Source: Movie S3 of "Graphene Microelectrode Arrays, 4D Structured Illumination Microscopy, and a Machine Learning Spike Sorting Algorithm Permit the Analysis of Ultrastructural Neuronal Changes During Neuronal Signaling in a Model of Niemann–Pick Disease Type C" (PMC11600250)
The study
The authors grow primary hippocampal neurons from 2-day-old rats on transparent graphene microelectrode arrays, combining electrical recording with imaging. They compare untreated neurons with neurons given U18666A, an inhibitor of intracellular cholesterol transport used to mimic Niemann-Pick disease type C.

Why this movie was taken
It is the control (no U18666A) recording; Movie S4 is its drug-treated counterpart. Neurons express the calcium sensor jGCaMP7b from an AAV with a synapsin promoter, added on day 4 in vitro; SIM was done at about day 27. The single grey channel is GCaMP fluorescence, brighter when calcium rises, which also outlines the cells. Live sectioning structured illumination microscopy, 488 nm, 60x water lens; 20 time points, 12 sections each, over 40 s (about 2 s per time point). One panel, no printed clock or scale bar. Each frame is probably a projection of the sections, but this is not stated.

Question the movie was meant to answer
In untreated neurons, what do the fine neuronal structures look like, and do their shape and calcium signal change or stay the same during the recording?

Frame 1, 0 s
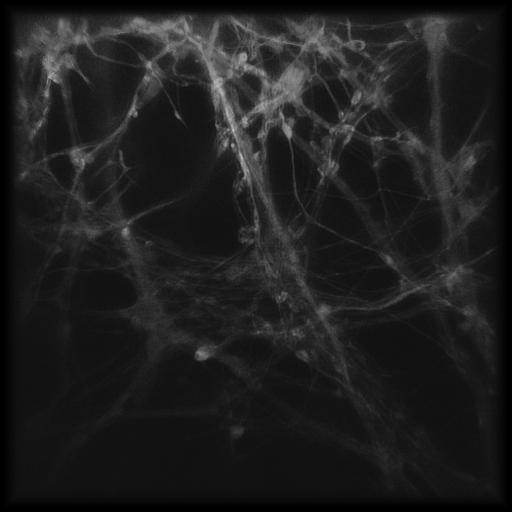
These hippocampal neurons, about four weeks in culture, have built a dense network in which dendrites and thin axons cross and bundle together. In such cells, spikes and synaptic input open voltage-gated calcium channels and NMDA receptors. Calcium rises within milliseconds, then pumps and exchangers clear it over hundreds of milliseconds to seconds. The cytosolic sensor jGCaMP7b reports those rises and, because its resting fluorescence is high, also fills quiet neurites. U18666A blocks cholesterol export from late endosomes and lysosomes; this untreated culture provides the baseline for neurite shape and calcium over 40 s.

The network looks established and largely continuous. A thick bundle of neurites runs beside a broad body with stout processes, and single fine processes span gaps that lack labelled neurites. The body is only about ten times as wide as the thinnest processes and shows no clear nucleus, so it may be a soma or a large dendritic or axonal enlargement. One thin, probably axonal process leaves a spindle-shaped swelling and runs on unbroken. Many rounded swellings sit along neurites, some with dim centres. Many are probably synaptic boutons; others could be organelle-filled enlargements that exclude the sensor, or mild beading. The bundle's brightest strand may hold more calcium, but more sensor or thickness would look the same, so activity cannot be judged from one time point.

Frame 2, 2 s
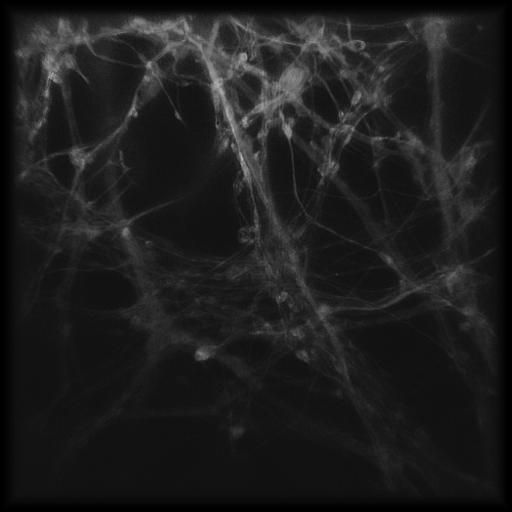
The network holds its shape over these two seconds, and no neurite shows a clear calcium transient of its own. The thick bundle, the swellings along it and the thin process leaving the spindle-shaped swelling all keep their positions and continuity. That is expected, since microtubules and adhesion stabilise mature neurites over seconds, whereas calcium can change far faster.

The whole field dims by about 8%, and the broad body and its processes fall with the bundle and swellings. A calcium rise from a burst of spikes would do the opposite, so the neurons are not starting to fire together. A fast first phase of jGCaMP7b bleaching is the simplest explanation, but sensor recovering from activity just before the recording would also decay together, and two samples cannot separate these. A single spike could have risen and largely decayed between samples. The swellings neither grow nor split, which argues against rapid beading but leaves their identity open.

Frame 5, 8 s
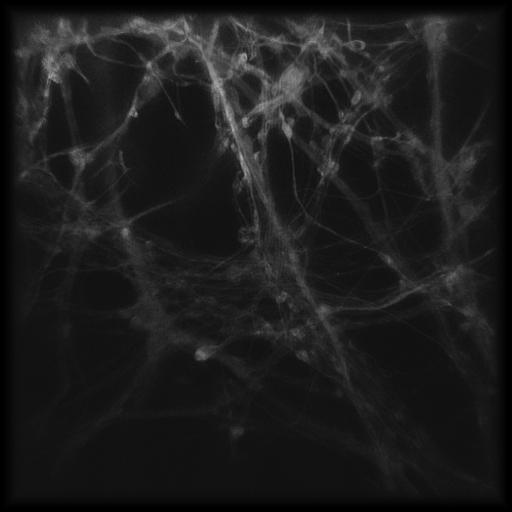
The neurons stay quiet and structurally stable over these six seconds. No soma, dendrite or swelling shows a calcium rise that stands out from its neighbours. The slight dimming is shared across cell bodies and neurites, which suggests bleaching of jGCaMP7b or a small focus change rather than many cells clearing calcium together.

Mature hippocampal cultures often fire in synchronised bursts separated by seconds to tens of seconds. The sensor's slow decay would probably carry a strong burst into at least one of these samples, so the network is probably between bursts or weakly active. Isolated spikes could still be missed.

The rounded swellings beside the bundle keep their dim centres and brighter rims, and the spindle-shaped swelling keeps its thin, unbroken process. This persistence makes brief local calcium signals an unlikely cause and favours lasting structure, perhaps organelles or vacuoles excluding the cytosolic sensor. Without an organelle marker, their contents remain unknown.

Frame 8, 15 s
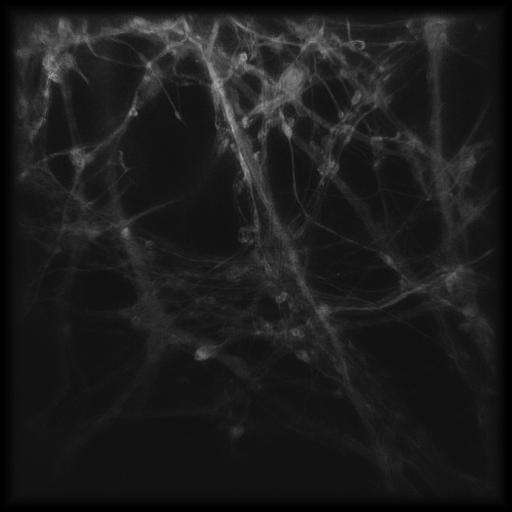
The neurons remain without a calcium transient through these seven seconds. No dendrite, axon or swelling brightens and then decays on its own, and the broad body stays in step with its processes. Strong network bursts are unlikely to have been missed at one sample every 2 s, but small or single-spike signals could have been.

Most swellings, including those beside the bundle and along the thin axon-like process, hold their positions. In other neurons, fast-transported cargo moves at roughly a micrometre per second, so bulges travelling with it would probably have shifted by now; anchored boutons or other persistent enlargements fit better. One swelling does change shape: on the neurite bordering the upper end of the large gap, a lobed swelling tightens into three compact spots, and its free lobe becomes rounder. Its neighbours do not move, so this is probably a small local rearrangement, although redistribution of sensor inside it would look similar. The short process with a small bulb in the same gap neither extends nor retracts.

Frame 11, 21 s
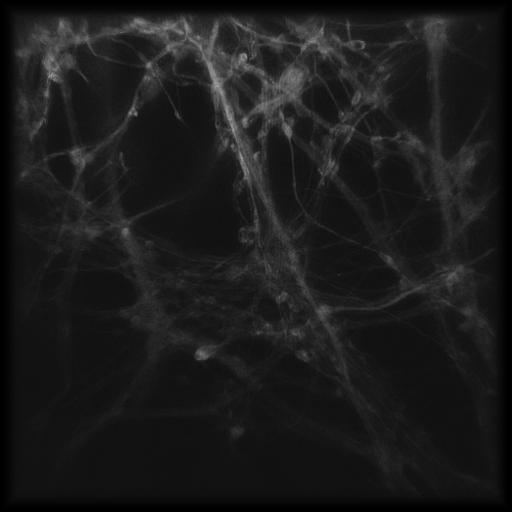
The neurons show no separate calcium rise between 15 and 21 s, and most of their architecture stays fixed. The broad body and its processes fade along with the surrounding neurites, leaving the field about a quarter dimmer than at the start. jGCaMP7b signals usually decay within a few seconds after a burst, so a decline lasting about 20 s fits gradual bleaching better than calcium clearance. The fall is uneven: the spindle-shaped swelling has lost about a third of its signal and some neurites less, which uneven illumination or slight defocus could cause.

The spindle-shaped swelling keeps its outline, and its thin process follows the same bend without a break or new beads. In injured axons, calcium overload can break down microtubules and cause beading within minutes, so this stability gives no sign of acute damage, although the window is short. At the far side of the large gap, a short branch with a blunt tip begins to lose its end at about 21 s. The neighbouring neurites stay put, so the tip is probably starting to shorten or bend rather than the whole field going out of focus.

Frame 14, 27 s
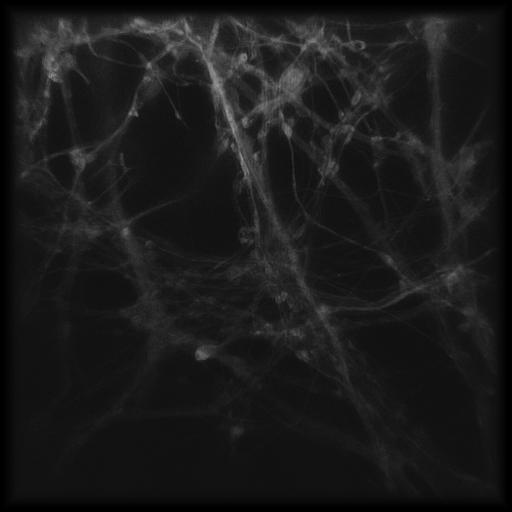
The neurons still show no calcium transient, but two small neuronal endings change shape between 21 and 27 s. At the far side of the large gap, the blunt-tipped short branch finishes shortening by roughly the width of a thin process, while its base stays in place. On the neurite bordering the gap's upper end, the round free lobe of the lobed swelling narrows to a point and begins to extend into the gap.

The two tips change in opposite senses while the surrounding neurites stay aligned, so drift or a shared focus shift is an unlikely cause. Actin-driven remodelling can move spines and filopodia over seconds in other neurons and would fit here, but actin is not labelled; bending of a loosely attached tip out of the imaged depth is another possibility.

The broad body stays matched to its processes, and the spindle-shaped swelling and its thin process keep their outline and bend. The faint process crossing the large gap is harder to follow at its far end, mostly as its weak signal nears the background. The swelling beside the bundle keeps its dim centres, which favours a lasting structure, whether organelles, vacuoles or a looped neurite.

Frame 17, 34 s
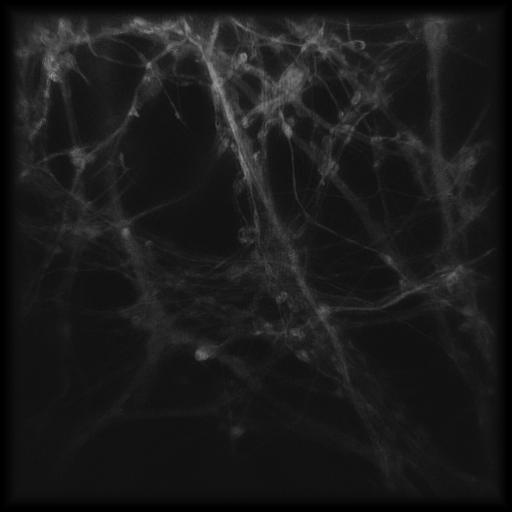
The neurons stay without a resolved calcium transient through 34 s, while one fine ending keeps remodelling. The pointed lobe on the neurite bordering the large gap grows longer and thinner, reaching further into the gap, and its tip region brightens relative to the fading network. Only this tip brightens, and it does so as it lengthens without a decay, so more sensor-filled cytoplasm there explains it better than a local calcium rise. The tip could be a filopodium or spine-like protrusion, or a lobe bending into view; its identity is not labelled.

The blunt-tipped branch on the gap's other side stays short, so its earlier change has not reversed. The faint process crossing the large gap remains close to the background at its far end, and small differences there say little about growth.

The broad body still matches its processes, the spindle-shaped swelling keeps its unbroken process, and the swelling beside the bundle keeps its dim centres. Most of the network is therefore stable, and local motility is confined to small endings. Frequent strong network bursts are unlikely in a stretch this long, though sparse firing or small single-spike signals could still be missed.

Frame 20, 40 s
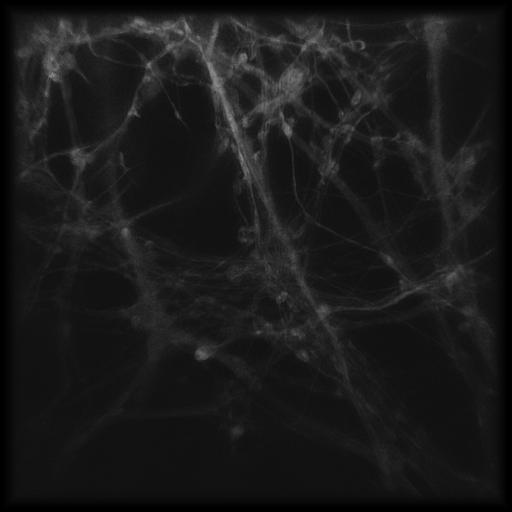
The neurons end the recording with no resolved calcium transient and with most of their architecture intact, but the protrusion at the edge of the large gap is still extending. Between 34 and 40 s its tip narrows and reaches further; since 21 s it has advanced by about the width of a thin process, probably a few tenths of a micrometre if those processes are near the resolution limit. The blunt-tipped branch opposite remains shortened. A small bright spot on a fine neurite below the spindle's long process also shifts slightly along it, perhaps as moving cargo, though its signal is weak.

The network has faded to about two thirds of its starting signal, smoothly enough to fit bleaching. The spindle-shaped swelling keeps its unbroken process, and the swelling beside the bundle keeps its dim centres. Fine stripes across the broad body, present since the start, are probably residual illumination pattern, not cytoskeleton.

Over 40 s, this untreated culture therefore keeps stable shafts and swellings while a few small endings remodel. Stable attachment and cytoskeleton probably hold the shafts. The swellings occur without U18666A, so similar ones in treated neurons would not by themselves indicate a drug effect; their size and number would have to be compared.

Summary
Hippocampal neurons carry calcium signals through connected dendrites and axons: spikes and synaptic input let calcium in, and pumps and exchangers clear it. jGCaMP7b reports these rises and also fills resting neurites. At 0 s this four-week culture has thick neurite bundles, fine single processes, a broad body that may or may not be a soma, and many rounded, probably bouton-like swellings. The gaps lack labelled neurons but may hold glia, which the synapsin promoter would leave dark.

Through 40 s the bundles, the spindle-shaped swelling and its thin process keep their position and continuity. Small endings do change. At the edge of the large gap, a lobed swelling tightens between 8 and 15 s, then from about 21 s its free lobe draws out into a pointed protrusion that is still lengthening at 40 s. Opposite, a blunt-tipped branch shortens between about 19 and 25 s and stays short. Signal falls by a third overall, fastest in the first 2 s, most likely from bleaching. The fall is uneven, about half in the spindle-shaped swelling and less than a quarter in parts of the lower network.

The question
Untreated neurons have long, continuous neurites, tight bundles, thin axon-like processes and scattered swellings, some with dim centres. Shafts and most swellings keep their shape for 40 s, with no breakage or new beading. A few fine endings extend or shorten by about the width of a thin process, while their neighbours stay fixed.

Calcium shows no resolved transient at any of the 20 time points: after allowing for the fading, no neurite or swelling rises and decays on its own. A local rise of about a third lasting one or two samples should have stood out. Smaller signals, single spikes between samples and slow changes hidden in the fading remain untested. One untreated field also cannot show how U18666A differs, and 40 s says little about slower remodelling.

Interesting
1. One ending extends while another shortens across the same gap, against a stable network. The shape changes are clear, but whether they are filopodia, spines or loosely attached tips is a guess. Actin and membrane labels, faster deep stacks and an actin inhibitor would test this, and counts could be compared with treated cultures. A third short process in the gap ends in a small bulb that stays put, so motility is not shared by all endings.

2. Dim-centred swellings and small loops persist along neurites without drug. They could be boutons, organelle-rich varicosities, vacuoles, curled neurites or mild degeneration. Mechanical stress can also induce axonal varicosities rapidly and reversibly in cultured neurons (PMC7886671). I am confident that they persist, but unsure what they are. Synaptic-vesicle, LAMP1 and filipin labelling, then electron microscopy, would separate these.

3. Neurites gather into thick, fairly straight bundles, leaving open spaces. Adhesion between neurites, tension or weak attachment to the substrate could produce this. The pattern is clear, but its cause is a guess. Laser cutting would reveal recoil under tension; comparing graphene with coated glass, with glia stained, would test the substrate's role.

